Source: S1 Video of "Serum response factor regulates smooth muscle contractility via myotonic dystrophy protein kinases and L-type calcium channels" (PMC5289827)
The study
The authors delete Srf in smooth muscle cells of mice with a tamoxifen-inducible knockout, and study gene expression, calcium signals and contraction in gut muscle.

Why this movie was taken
It is the wild-type (Srf WT) recording; a separate movie shows the knockout. A flat, pinned piece of mouse jejunum was loaded with the calcium dye Fluo-4 (grey, brighter when calcium rises) and filmed with a fluorescence microscope. Labels mark a region on longitudinal muscle (green), one on ICC-MY (red; myenteric interstitial cells of Cajal, the pacemaker cells) and tissue movement (cyan, with a looping track drawn on the image). The box below holds traces in the same three colours: cyan movement, green muscle, red ICC-MY. The printed clock runs from 0.200 to 74.600, unit not shown, probably seconds. No scale bar. It is not stated whether the displayed image was stabilised for movement.

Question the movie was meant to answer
How does calcium change over time in the longitudinal muscle and in ICC-MY of wild-type jejunum, how do the two signals relate in time, and how does the tissue move?

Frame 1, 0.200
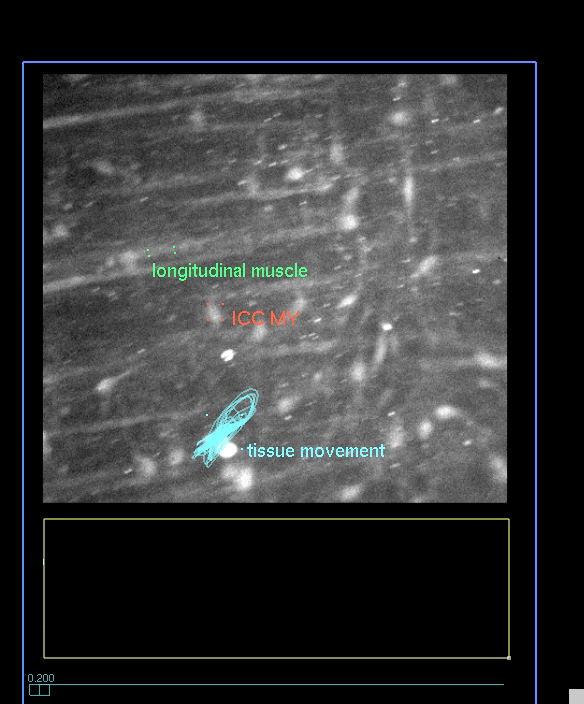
This flat piece of wild-type jejunum contains the machinery of a gut rhythm. Longitudinal smooth muscle cells lie in parallel, appearing as long faint streaks, and among them are brighter rounded or spindle-shaped bodies, one marked as ICC-MY. Others may be interstitial cells too, but brightness alone cannot identify them.

From other work, ICC-MY release stored calcium, which opens Ano1 chloride channels and generates slow waves. Gap junctions carry this depolarisation into muscle, where L-type channels admit calcium, and calcium-calmodulin activates myosin light chain kinase to drive shortening. SRF supports contractile genes in smooth muscle, so this recording gives the intact reference for how pacemaker calcium, muscle calcium and movement fit together.

At this moment the muscle is dim and the marked ICC-MY only modestly bright, compatible with a pause between calcium rises. One frame cannot establish that, because Fluo-4 brightness also depends on dye loading and focus. The traces have barely begun, so timing is still unknown. The movement track, apparently drawn from the whole recording, already shows that the tissue repeatedly swings out and returns. Its path is oblique to the longitudinal fibres, so circular muscle or pull from neighbouring, pinned tissue probably contributes as well.

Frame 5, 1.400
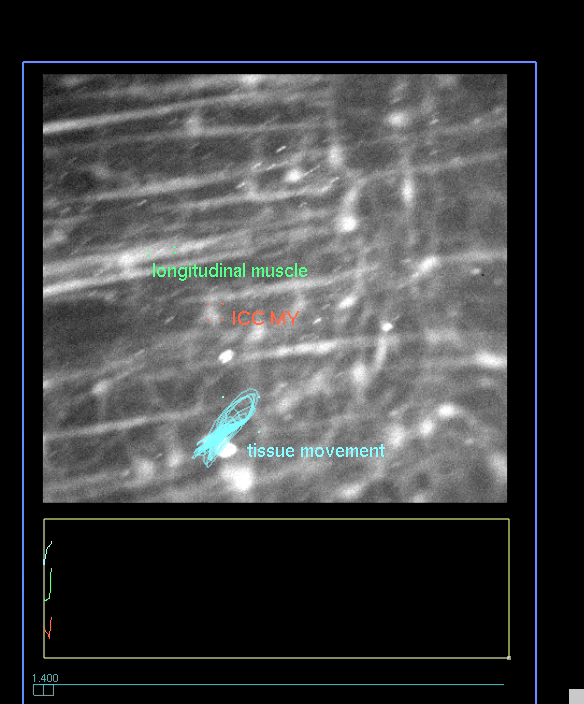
The longitudinal muscle fires, its calcium climbing steeply within the last 0.3 clock units. Its trace stays flat until 1.100, then jumps as many parallel fibres brighten together, which supports the earlier reading of a pause. Such a fast, shared rise fits electrically coupled cells opening L-type channels on a slow wave, probably with action potentials. Fibres on the side beyond the marked muscle seem slightly brighter already at 1.100, so activation may be spreading along the sheet.

The ICC-MY signal dips, then rises in the same interval, so this sampling cannot show which cell leads. Its body hardly stands out more, and light from active muscle above it may add to its trace.

Movement began before the marked muscle's calcium rise and was slowing by 1.100, so this upstroke did not start it; recoil from an earlier contraction or pull from neighbouring tissue is more likely. Fine puncta smear again at 1.400, suggesting faster motion, perhaps the first shortening.

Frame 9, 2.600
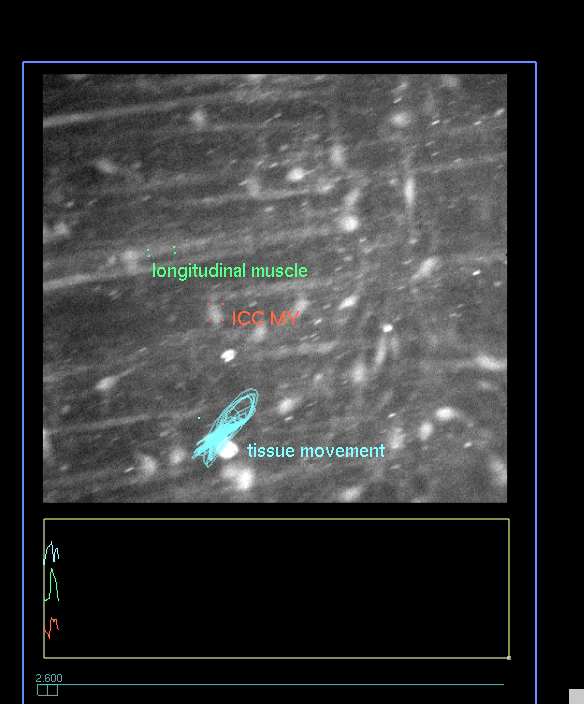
The longitudinal muscle ends its calcium transient: after a jump of about 0.3 clock units, it takes roughly 1.2 to fall back near baseline, and the parallel fibres dim together. Repolarisation has probably closed L-type channels while SERCA and plasma-membrane pumps clear calcium more slowly than it entered.

The marked ICC-MY stays raised, with a small notch, and has only partly declined by 2.600. Its body stands out better as the fibres fade, so light from muscle cannot easily explain all its signal. In other work, sustained calcium release in ICC-MY accompanies the slow-wave plateau. Its first rise remains unresolved.

The tissue makes its fastest swing just after the muscle upstroke, pauses at the far end around 2.000–2.300, then starts back as muscle calcium nears baseline. That order fits contraction, then recoil as myosin is dephosphorylated, though neighbouring pull could contribute. Cells hold position while the movement marker travels, so the image appears stabilised, making displacement alone an unlikely cause of the dimming.

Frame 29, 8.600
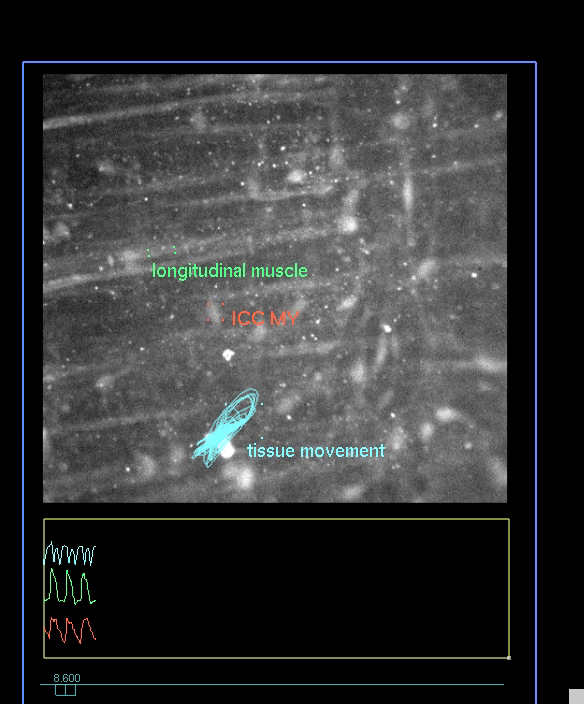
The jejunal sheet has settled into a rhythm. Longitudinal muscle has now fired three times, about 2.5 clock units apart, returning near baseline each time; if the unit is seconds, that is roughly 24 cycles per minute, close to the 27 per minute of calcium-release clusters imaged in mouse jejunal ICC-MY (PMC7093646).

In the third cycle, muscle is already bright at 6.200, whereas the marked ICC-MY and a nearby cell with a slender process become clearest at 6.800–7.100. Both outlast the muscle, fading by about 8.000–8.600. This later, broader calcium rise fits prolonged store release supporting a slow-wave plateau. The visible ICC peak did not trigger muscle here; the slow wave probably arrived through the coupled network, though small initiating releases could be missed.

The movement trace shows two humps per calcium cycle, one while the tissue rests and one at the far end of its swing. It therefore seems to measure distance from a middle position, and each cycle contains a single contraction and a single recoil.

The drawn trace can lag the image by one step, as at 6.200, but the uneven brightening at 1.100 is visible in the fibres themselves, so it may still be a spreading wave.

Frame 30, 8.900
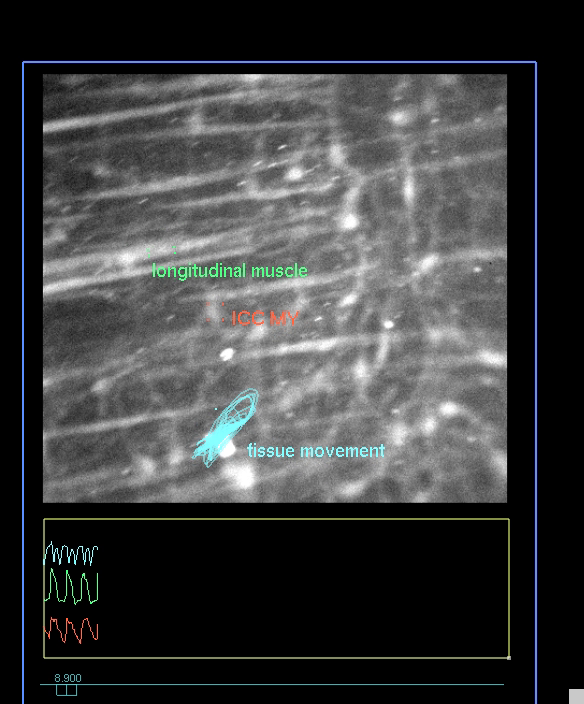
The longitudinal muscle fires its fourth calcium transient on schedule. Its fibres were dim at 8.600 and are bright across the field at 8.900, about 2.5 clock units after the last upstroke. No wavefront is visible, so the fibres were recruited within about 0.3 units, as expected of coupled cells opening L-type channels on one slow wave.

The ICC-MY trace turns up from its trough in the same step, so no lead is resolved. The marked body still barely stands out, so muscle light may contribute to this early rise, with the cell's own larger release perhaps following. Several cells and processes running across the fibres also brighten; they could be interstitial cells or circular muscle.

The tissue had finished recoiling by about 8.300 and lay at rest at 8.600, so this movement starts with the muscle upstroke, as expected if calcium triggers shortening. Puncta now smear closer to the fibre axis than the overall movement track, which hints that longitudinal shortening is starting.

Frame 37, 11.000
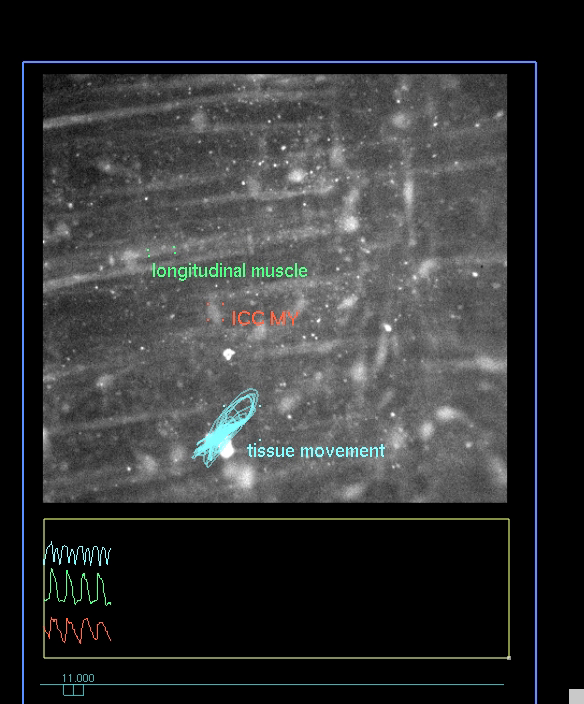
The jejunal sheet completes its fourth cycle, and muscle and interstitial cells again switch off in sequence. The longitudinal fibres are brightest at 8.900-9.200, fade from 9.500 and are near baseline by about 10.100, as expected when L-type channels close and calcium is pumped out.

As they dim, the marked ICC-MY emerges most clearly at 9.500-9.800, supporting the delayed release suggested last time; its trace is still falling at 11.000. Cells with slender processes also stand out then, and fine branching processes appear between the fibres, probably part of the ICC-MY network. These have faded by 10.400 and stay faint once the puncta are sharp again, so motion blur cannot explain their loss, although a shift of focus could contribute. Shared release would help sustain the slow-wave plateau.

Puncta streak until 9.200, sharpen at 9.500-9.800, then streak again from 10.100, more faintly by 10.400. This fits shortening, a brief hold and slower recoil, with motion following muscle calcium, although neighbouring pull remains possible.

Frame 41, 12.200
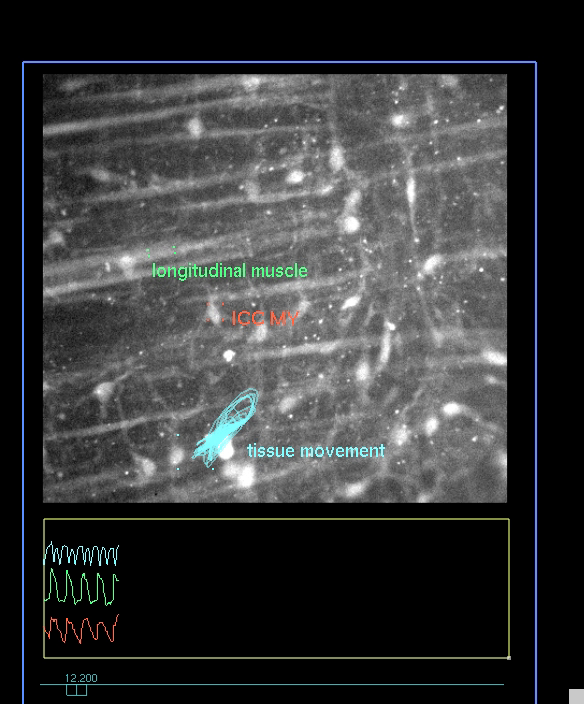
The jejunal sheet fires its fifth cycle, and the order seen before repeats: longitudinal muscle first, interstitial cells brightest later. The parallel fibres are dim at 11.000 and bright together at 11.300, about 2.4 clock units after the last upstroke. They stay bright through 11.600 and only begin to fade by 12.200, as L-type channels probably start to close.

The marked ICC-MY is still faint and diffuse while muscle is bright at 11.300-11.600, then sharpens into a distinct body at 11.900-12.200. Its trace is still climbing as the muscle trace turns down, so muscle light alone cannot explain it. Neighbouring cells and fine branching processes emerge over the same period, suggesting release shared across a network. Sharper focus as motion slows may add to this.

Puncta streak most at 11.600 and are nearly round by 12.200, as the tissue reaches the far part of its swing. These streaks run clearly oblique to the fibres, weakening my earlier hint of mainly longitudinal shortening; circular muscle or neighbouring pull probably contributes.

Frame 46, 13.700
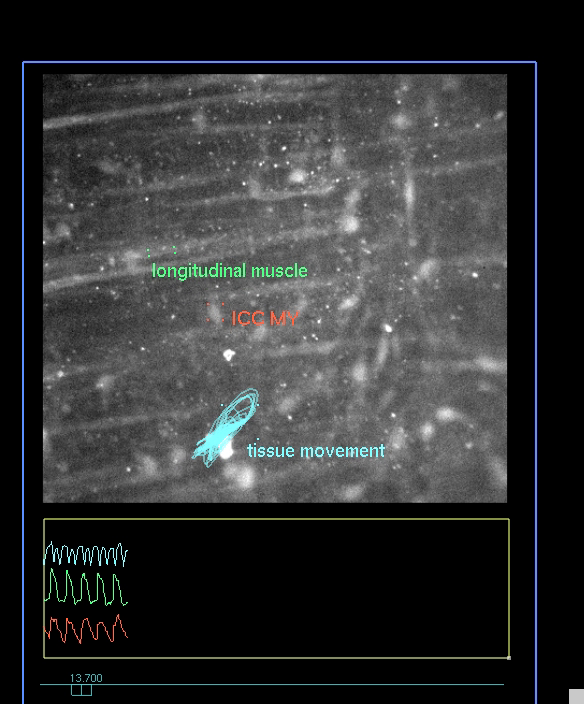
The sheet now repolarises and relaxes, completing its fifth cycle. Longitudinal muscle loses calcium first: its fibres, already dimming, are near baseline by about 12.800, as pumps remove calcium after L-type entry has probably stopped. The marked ICC-MY and fine branching network are still distinct at 12.500, then fade by 13.100; the ICC-MY trace keeps falling at 13.700 after muscle has levelled off. Store release is probably ending and SERCA refilling the stores for the next slow wave.

The tissue barely moves until 12.500, then swings back as muscle calcium completes its fall. Recoil is fastest between 12.500 and 13.100, and most of it happens with muscle calcium already near baseline; puncta streak most at 12.800 and sharpen by 13.400–13.700. Relaxation thus lags calcium, consistent with slow myosin dephosphorylation and elastic recoil.

At 13.700 puncta are sharp but cell bodies look softer, so focal depth may shift as the tissue moves.

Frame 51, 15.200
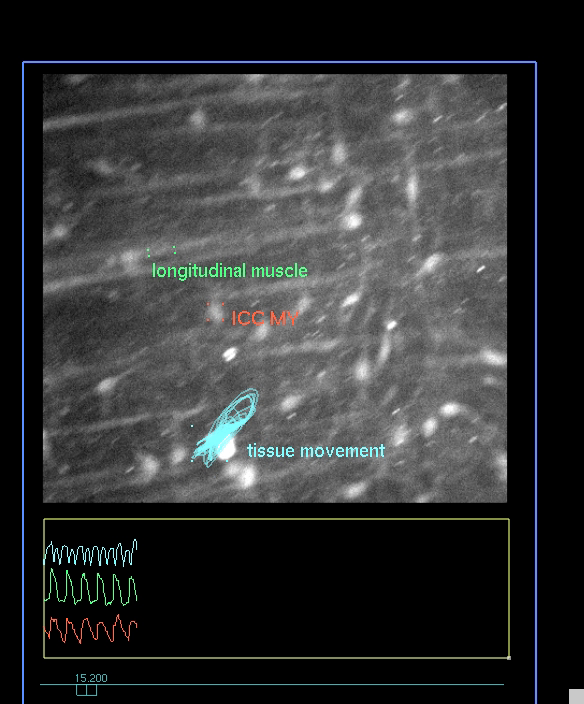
The jejunal sheet fires its sixth cycle and is already repolarising. Longitudinal muscle goes from dim at 13.700 to bright across the field at 14.000, stays bright through 14.600 and fades by 15.200, as L-type channels probably close and pumps clear calcium.

Interstitial cells lag again. The marked ICC-MY is diffuse at 14.000 and clearest at 14.600–14.900. Nearby, a cell with a slender process brightens by 14.300, and fine processes form a mesh linking cell bodies by 14.600. At 15.200 these bodies outlast the fading fibres, consistent with store release supporting a plateau. The mesh blurs once motion resumes, so its loss alone does not show that calcium fell.

The tissue swings steadily from 13.700 to 14.600, holds until 14.900, then starts back as muscle calcium falls. Contraction therefore probably peaks late in the muscle transient, since myosin phosphorylation and force development lag calcium, and relaxation begins as calcium clears.

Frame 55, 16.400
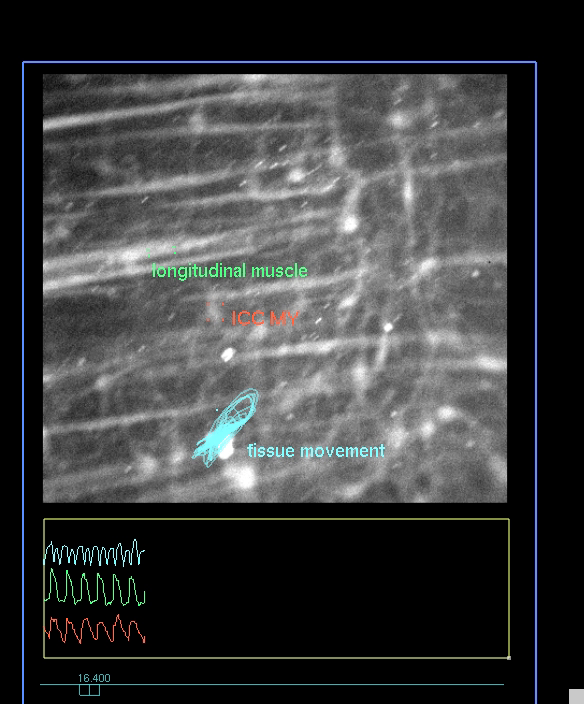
The jejunal sheet rests fully and then fires its seventh cycle. Longitudinal fibres finish dimming by 15.500, stay dim through 16.100 and are bright across the field at 16.400, 2.4 clock units after the last upstroke. This steady interval suggests that slow waves still pace the coupled muscle, with L-type channels probably opening on the new wave. The marked ICC-MY and its neighbours fade more slowly, reaching their trough around 16.100. At 16.400 the ICC-MY still barely stands out, and its trace only begins to turn up, again fitting a later, larger store release.

The tissue recoils fast until about 15.500, then lies almost still, its puncta round at 15.800–16.100. They streak again only as the fibres brighten, so movement again restarts with muscle calcium, from rest, as expected if calcium triggers shortening. The movement trace stays raised during this stillness, so that level marks the resting position rather than continuing motion.

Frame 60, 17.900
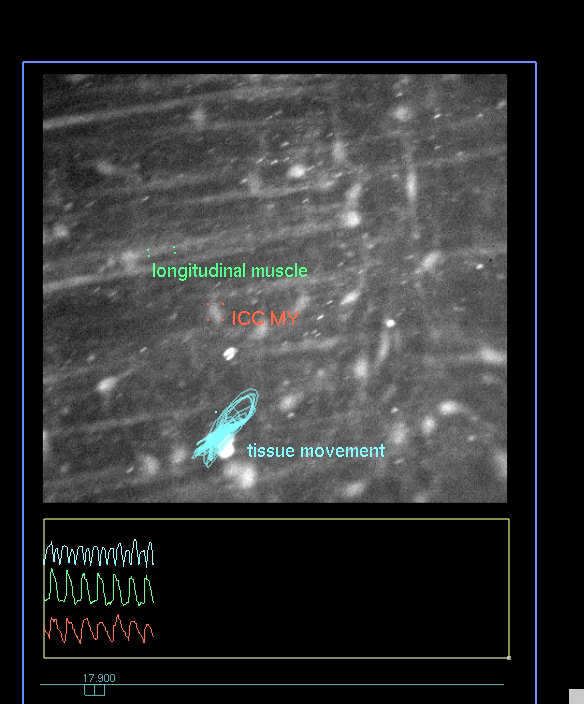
The jejunal sheet completes its seventh activation and begins to relax. Longitudinal fibres stay bright through 17.000, fade at 17.300 and are dim by 17.900, their trace almost at baseline, as L-type entry has probably stopped and pumps clear calcium.

Interstitial cells follow their usual delay. The marked ICC-MY is diffuse at 16.400–16.700, becomes distinct at 17.000–17.300 and is still visible at 17.600 after most fibres have dimmed. A neighbour with a slender process follows a similar course. The ICC-MY trace peaks lower than in most earlier cycles, while the muscle peak resembles the last one. Release in this one cell therefore does not appear to set muscle calcium, as expected if a coupled network shares the slow wave, though focus could also lower the peak.

Puncta shrink from streaks to sharp dots by 17.300, then streak again from 17.600. Shortening thus reaches its turning point as muscle calcium falls, and recoil follows, consistent with force lagging calcium.

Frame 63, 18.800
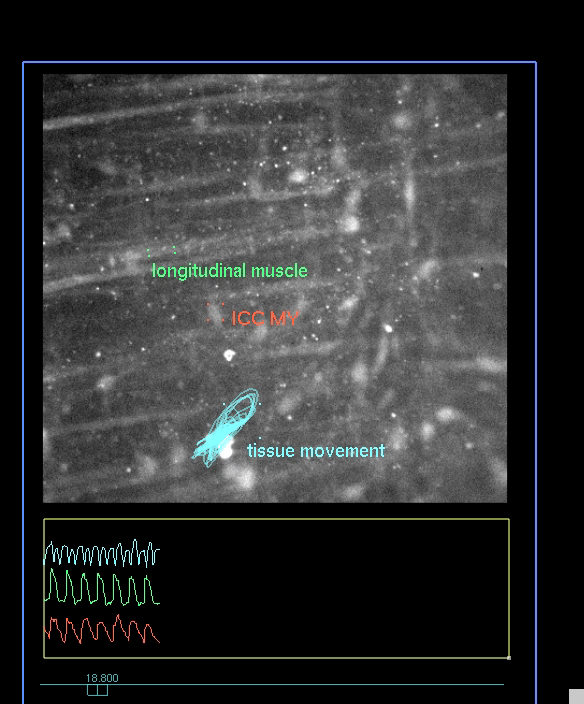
The jejunal sheet is in the quiet gap between slow waves, fully relaxed and not yet fired again. Longitudinal fibres dim a little further by 18.200, then stay dim to 18.800 with a nearly flat trace, so L-type entry has probably stopped and pumps hold calcium low. The marked ICC-MY trace is still falling at 18.800, after muscle has levelled off. Its stores are probably refilling through SERCA while Ano1 current is low, and 2.4 clock units have now passed since the last upstroke, so the next is due.

The tissue stops abruptly: puncta streak at 17.900 but are round from 18.200, while the movement trace sits on a raised plateau. This supports that level as the resting position.

One correction: as recoil ends, cells far from the tracked point shift across the fibres while others barely move, so stabilisation is only local, and the sheet deforms or rotates as it relaxes.

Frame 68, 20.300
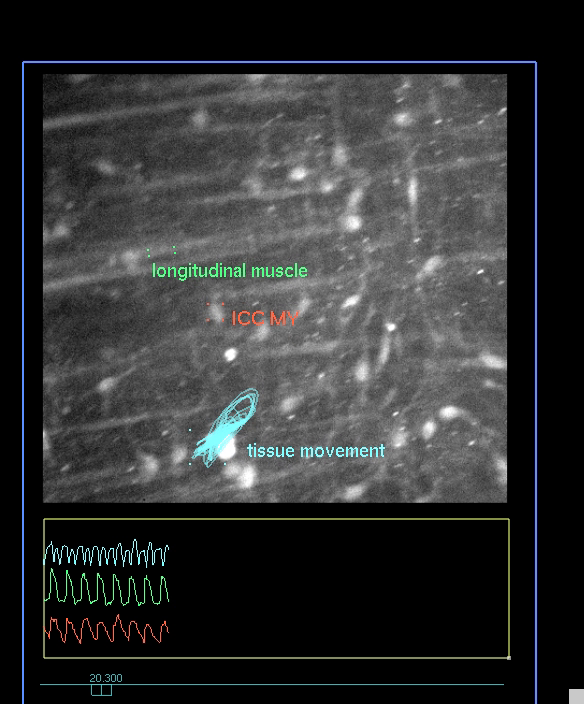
The jejunal sheet fires its eighth slow-wave response from full rest. Longitudinal muscle is dim at 18.800, bright across the field at 19.100 and almost dim again by 20.300. This upstroke comes 2.7 clock units after the last, but the eight so far average about 2.5, so the difference is within the sampling step and the pacing looks steady.

The marked ICC-MY is still diffuse when muscle is brightest. It becomes distinct at 19.700–20.000, along with the nearby cell with a slender process and a fine mesh, and remains visible at 20.300. The tissue was equally still at 18.800 without these cells standing out, so stillness alone does not reveal them. This favours a real delayed store release, although focal depth may differ between positions.

The tissue moves with the calcium rise, fastest between 19.100 and 19.700, stalls by 20.000, then turns back as muscle calcium falls. Cross-bridges formed after myosin phosphorylation would give this lag, with recoil following as they detach.

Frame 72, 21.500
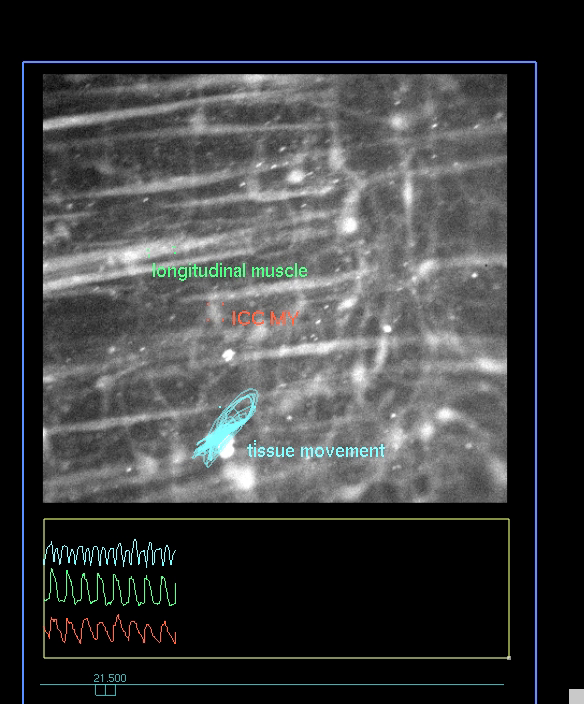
The jejunal sheet finishes relaxing, rests briefly and fires its ninth slow-wave response. Longitudinal fibres stay dim through 21.200, then brighten across the field at 21.500, 2.4 clock units after the last upstroke, consistent with coupled cells again opening L-type channels together. The marked ICC-MY and its neighbour with a slender process fade by 20.900. At 21.500 the ICC-MY trace turns up, but its body remains diffuse.

Fine curving processes between the fibres, however, appear in the same step as muscle. If they belong to ICC-MY, release may begin in the network before cell bodies reach their peak; nerve processes or circular muscle could also contribute. This corrects my earlier picture of the mesh as mainly a late feature: part of it can brighten at onset.

Recoil streaks the puncta until 20.600; they are round by 20.900–21.200 and lengthen slightly at 21.500, so movement again restarts with the calcium rise, probably as cross-bridges begin to cycle.

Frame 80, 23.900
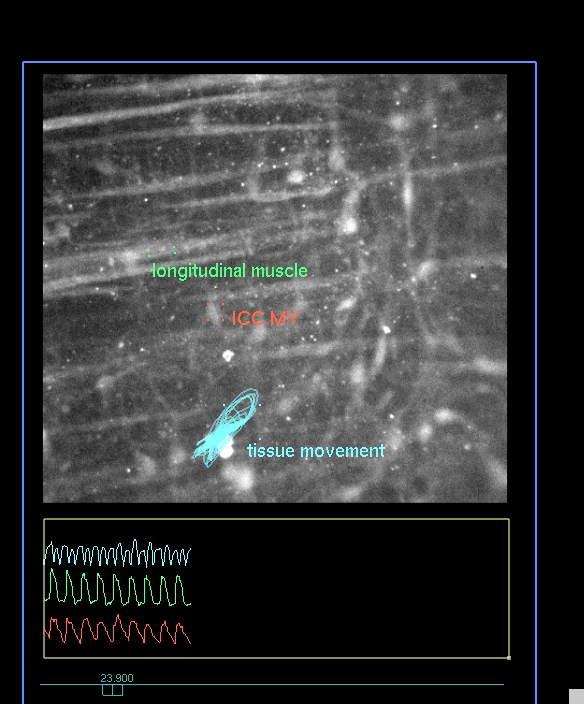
The jejunal sheet completes its ninth cycle and is caught in the upstroke of its tenth, 2.4 clock units after the last. At 23.900, longitudinal fibres beyond the marked muscle, on the side away from the ICC-MY, are already bright. The marked muscle has brightened moderately, and fibres past the ICC-MY remain nearly dim. The slow wave therefore probably crosses the sheet, recruiting L-type channels sequentially. The direction matches the spread suggested at 1.100, though one more partial frame cannot give its speed or origin.

Puncta are still round at 23.900, so muscle calcium rises before detectable shortening, the order excitation–contraction coupling predicts.

Earlier, a neighbour with a slender process and looping fine processes were distinct at 21.800 while fibres were still bright. The marked ICC-MY became clearest around 22.400 as muscle faded, and the neighbour outlasted most fibres at 22.700. Recoil streaked the puncta at 22.700–23.000, before rest by 23.600.

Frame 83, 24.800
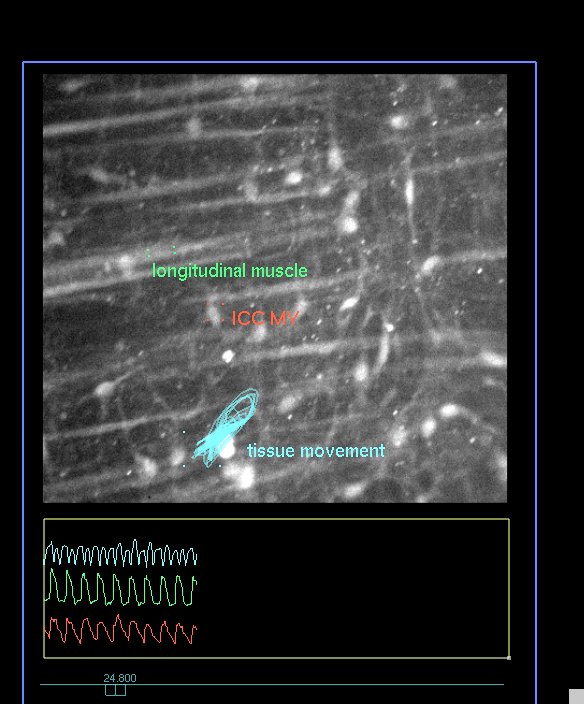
The slow wave finishes crossing the sheet, and contraction follows. Fibres past the ICC-MY, nearly dim at 23.900, are bright at 24.200, so the remaining muscle was recruited within about 0.3 clock units. This supports sequential activation through coupled cells. Fibres remain bright at 24.800, although several have begun to dim, as L-type entry probably wanes.

The cell with a slender process brightens already at 24.200, in the same step as the fibres around it, then sharpens. The marked ICC-MY emerges more gradually through 24.800, so interstitial cells need not share one delay.

Movement is slow until 24.200, fastest between 24.200 and 24.500, and still continuing at 24.800, a lag expected for myosin phosphorylation and cross-bridge recruitment. The movement trace is low near 24.500 because the tissue is then passing midway between its resting and contracted positions.

